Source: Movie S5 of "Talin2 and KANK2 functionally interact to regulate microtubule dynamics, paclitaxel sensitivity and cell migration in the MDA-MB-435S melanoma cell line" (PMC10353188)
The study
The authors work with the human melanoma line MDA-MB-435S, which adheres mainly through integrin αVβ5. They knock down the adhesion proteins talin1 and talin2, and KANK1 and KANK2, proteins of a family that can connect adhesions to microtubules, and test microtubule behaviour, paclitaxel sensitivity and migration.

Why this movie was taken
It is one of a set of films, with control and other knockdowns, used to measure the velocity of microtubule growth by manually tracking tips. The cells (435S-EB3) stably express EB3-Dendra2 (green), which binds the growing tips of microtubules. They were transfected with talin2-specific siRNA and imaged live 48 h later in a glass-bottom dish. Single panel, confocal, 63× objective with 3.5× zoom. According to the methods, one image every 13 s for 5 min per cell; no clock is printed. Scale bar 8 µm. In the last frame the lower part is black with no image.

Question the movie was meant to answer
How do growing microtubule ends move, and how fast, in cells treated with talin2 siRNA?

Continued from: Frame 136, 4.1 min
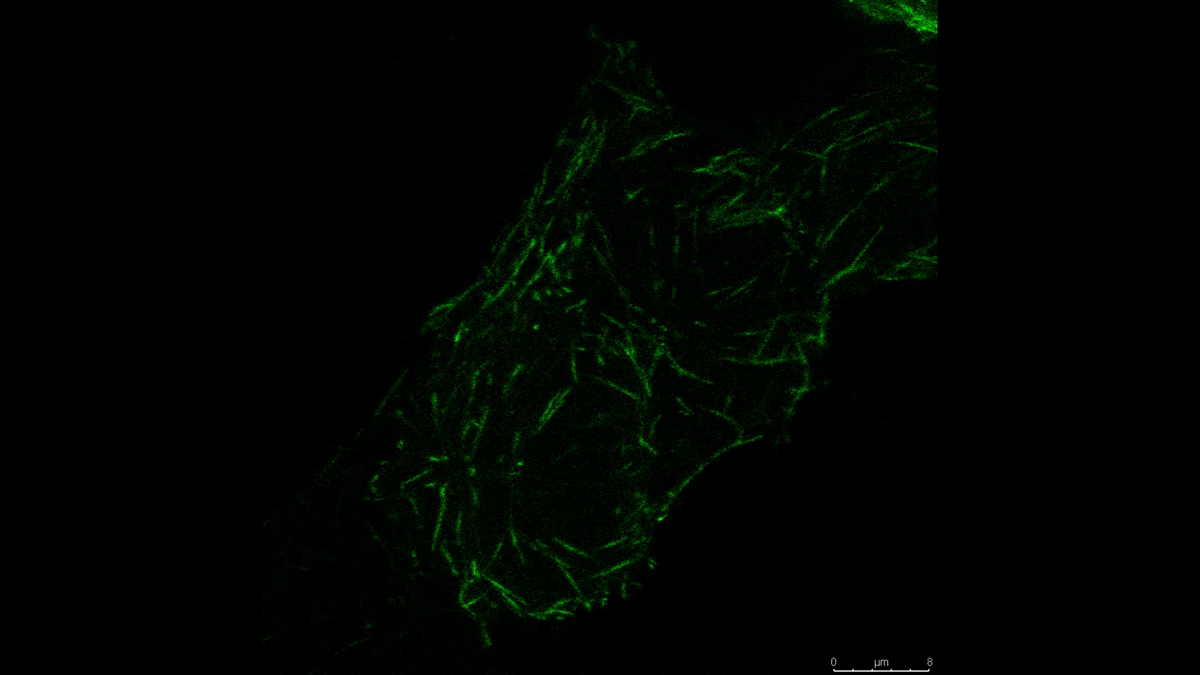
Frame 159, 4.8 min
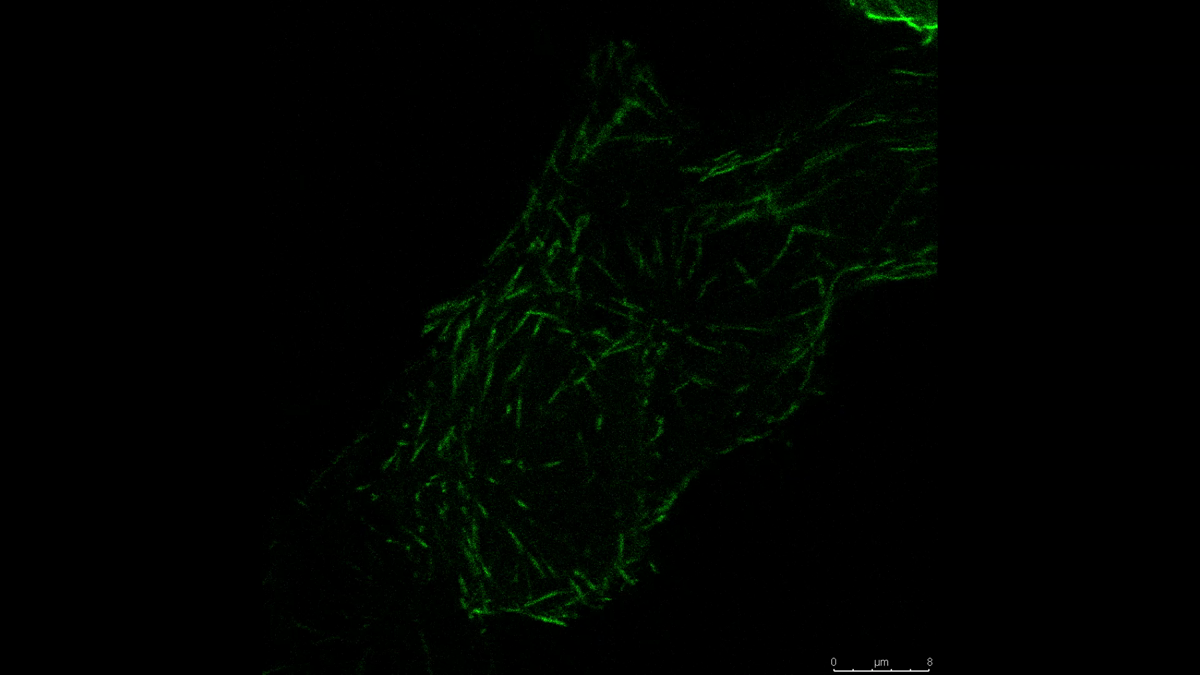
Microtubule tips grow at very different speeds over the same lower oval, so growth rate varies within one region. The leading end of the paired streak advances about 2 µm, then 3 µm in successive 13 s steps, or roughly 9 and 14 µm/min. It bends as it nears the putative boundary, where its label merges with other streaks by now. EB3 thins in the middle of this track but persists at its rear, again pointing to label on older lattice.

Lower down, a tip growing from the second focus covers only about 1 µm, then 0.5 µm per step, with no visible obstacle. Its EB3 streak shortens from about 3 to 1.5 µm, as expected when lattice maturation catches up with slowing growth.

Short streaks still radiate around the first focus, supporting an organising centre there. Along the concave flank, the continuous EB3 line breaks up while a smoother one forms toward the extension's corner, probably through new tips following the cortex. The controls are still needed to attribute any of this to talin2 loss.

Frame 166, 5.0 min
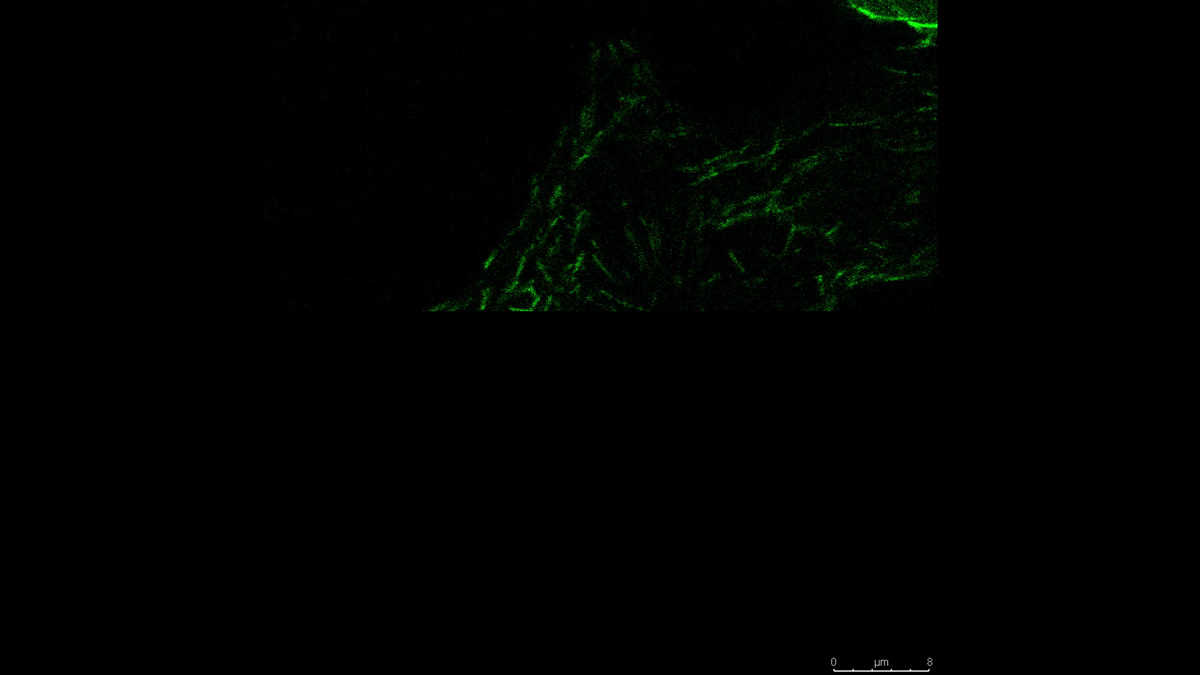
Microtubules keep growing and turning over in the upper part of the field, the only part still readable because the final scan stopped partway. The blank area therefore says nothing about microtubule loss, and the tips over the lower oval cannot be followed further.

Where the fan from the first focus meets the lower edge of the neighbouring process, a bent microtubule keeps its kink in place, while EB3 leaves about 3 µm of the limb facing that focus. A short streak appears just beyond its other end. Probably one tip grew around the bend along the edge as the older lattice behind it matured, though the short streak could belong to another microtubule. Parallel streaks at the blunt end of the neighbouring process largely keep their positions, consistent with tips stalling there, lingering lattice label or several microtubules sharing a track.

Over five minutes, the clearest tips advanced at roughly 8–17 µm/min, with some slowing further, while the cell outlines barely changed. EB3 signal fell by roughly 40% overall, probably largely by bleaching, so dimmer streaks alone do not mean less growth. Growth and arrival at the margin thus continue after talin2 siRNA; whether their speed changes requires the control films.

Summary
Microtubules in these melanoma cells grow at their plus ends, where EB3 binds recent lattice and is lost as that lattice matures. The arrays renewed themselves continuously: within 13 s of the start most interior streaks had moved or been replaced, while the cell outlines barely changed over five minutes. Tips fanned from a focus near the centre of the field toward the concave flank (0.2–1.2 min) and from a second focus beside the lower oval region, first hinted at by 0.7 min and clear by 2.1 min. A third set grew in the opposite direction to the fan, toward the blunt end of a neighbouring process (0.7–1.2 min). Some tips faded or met labelled tracks at the bundle bordering the oval (1.6–2.5 and 4.1 min), and others slowed with no visible obstacle (2.5 and 4.8 min). At the margin, EB3 clusters dispersed by 2.1 min, then formed long lines along the edge at 3.4–4.1 min, probably as arriving tips turned along the cortex. EB3 signal fell by about 40% over the movie, probably largely by bleaching. At 5.0 min the scan is incomplete, so the missing area says nothing about microtubule loss.

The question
The movie answers this partly. After talin2 siRNA, tips grow outward from two foci along straight or gently curved paths, then stall, fade or apparently bend along the cortex or the bundle. The clearest tips advanced at roughly 8–17 µm/min, many at 12–16; some slowed to 2–5 µm/min. The best tracks are the fan tip at 0.2–0.7 min, the oval tips at 0.7–1.2 and 2.1–2.5 min, and those crossing the oval at 3.4–4.8 min. With 13 s between frames, many pairings remain uncertain, and fast or short-lived tips may be missed. Whether talin2 loss changes speed requires pooled tracks from many control and knockdown cells and evidence of knockdown. In another melanoma line, RPMI-7951, talin2 knockdown raised growth velocity about 1.2-fold [PMC13081611], a difference too small to read from one cell.

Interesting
1. EB3 often marks 4–6 µm streaks, and a track over 10 µm long faded within about 26 s (by 3.4 min). The control-siRNA film shows similarly long streaks, so they probably reflect the EB3 line and not talin2 loss. EB3 probably lingers on older lattice, perhaps through overexpression, or several microtubules share a track. I am moderately sure. Titrating EB3 expression and co-imaging tubulin at 1–2 s intervals would separate these.

2. Growth runs outward on all sides of both foci, and along the bundle between them it runs away from the first focus. Two touching cells, with a third sending in the process from the side, seem more likely than one cell with two organising sites. I am confident of the foci and growth directions, less of the boundary. Membrane, DNA and pericentrin or γ-tubulin labels would decide.

3. EB3 lines the concave margin for about 10 µm (4.1 min), then reorganises by 4.8 min without clear edge movement. The control-siRNA film also has long EB3 lines along one margin, so this does not need talin2 loss. Cortical actin or adhesion-linked complexes may guide tips along the edge; this is speculative, and simple bending is possible. Faster imaging with actin, integrin β5 and KANK markers, in control and knockdown cells, would test it.

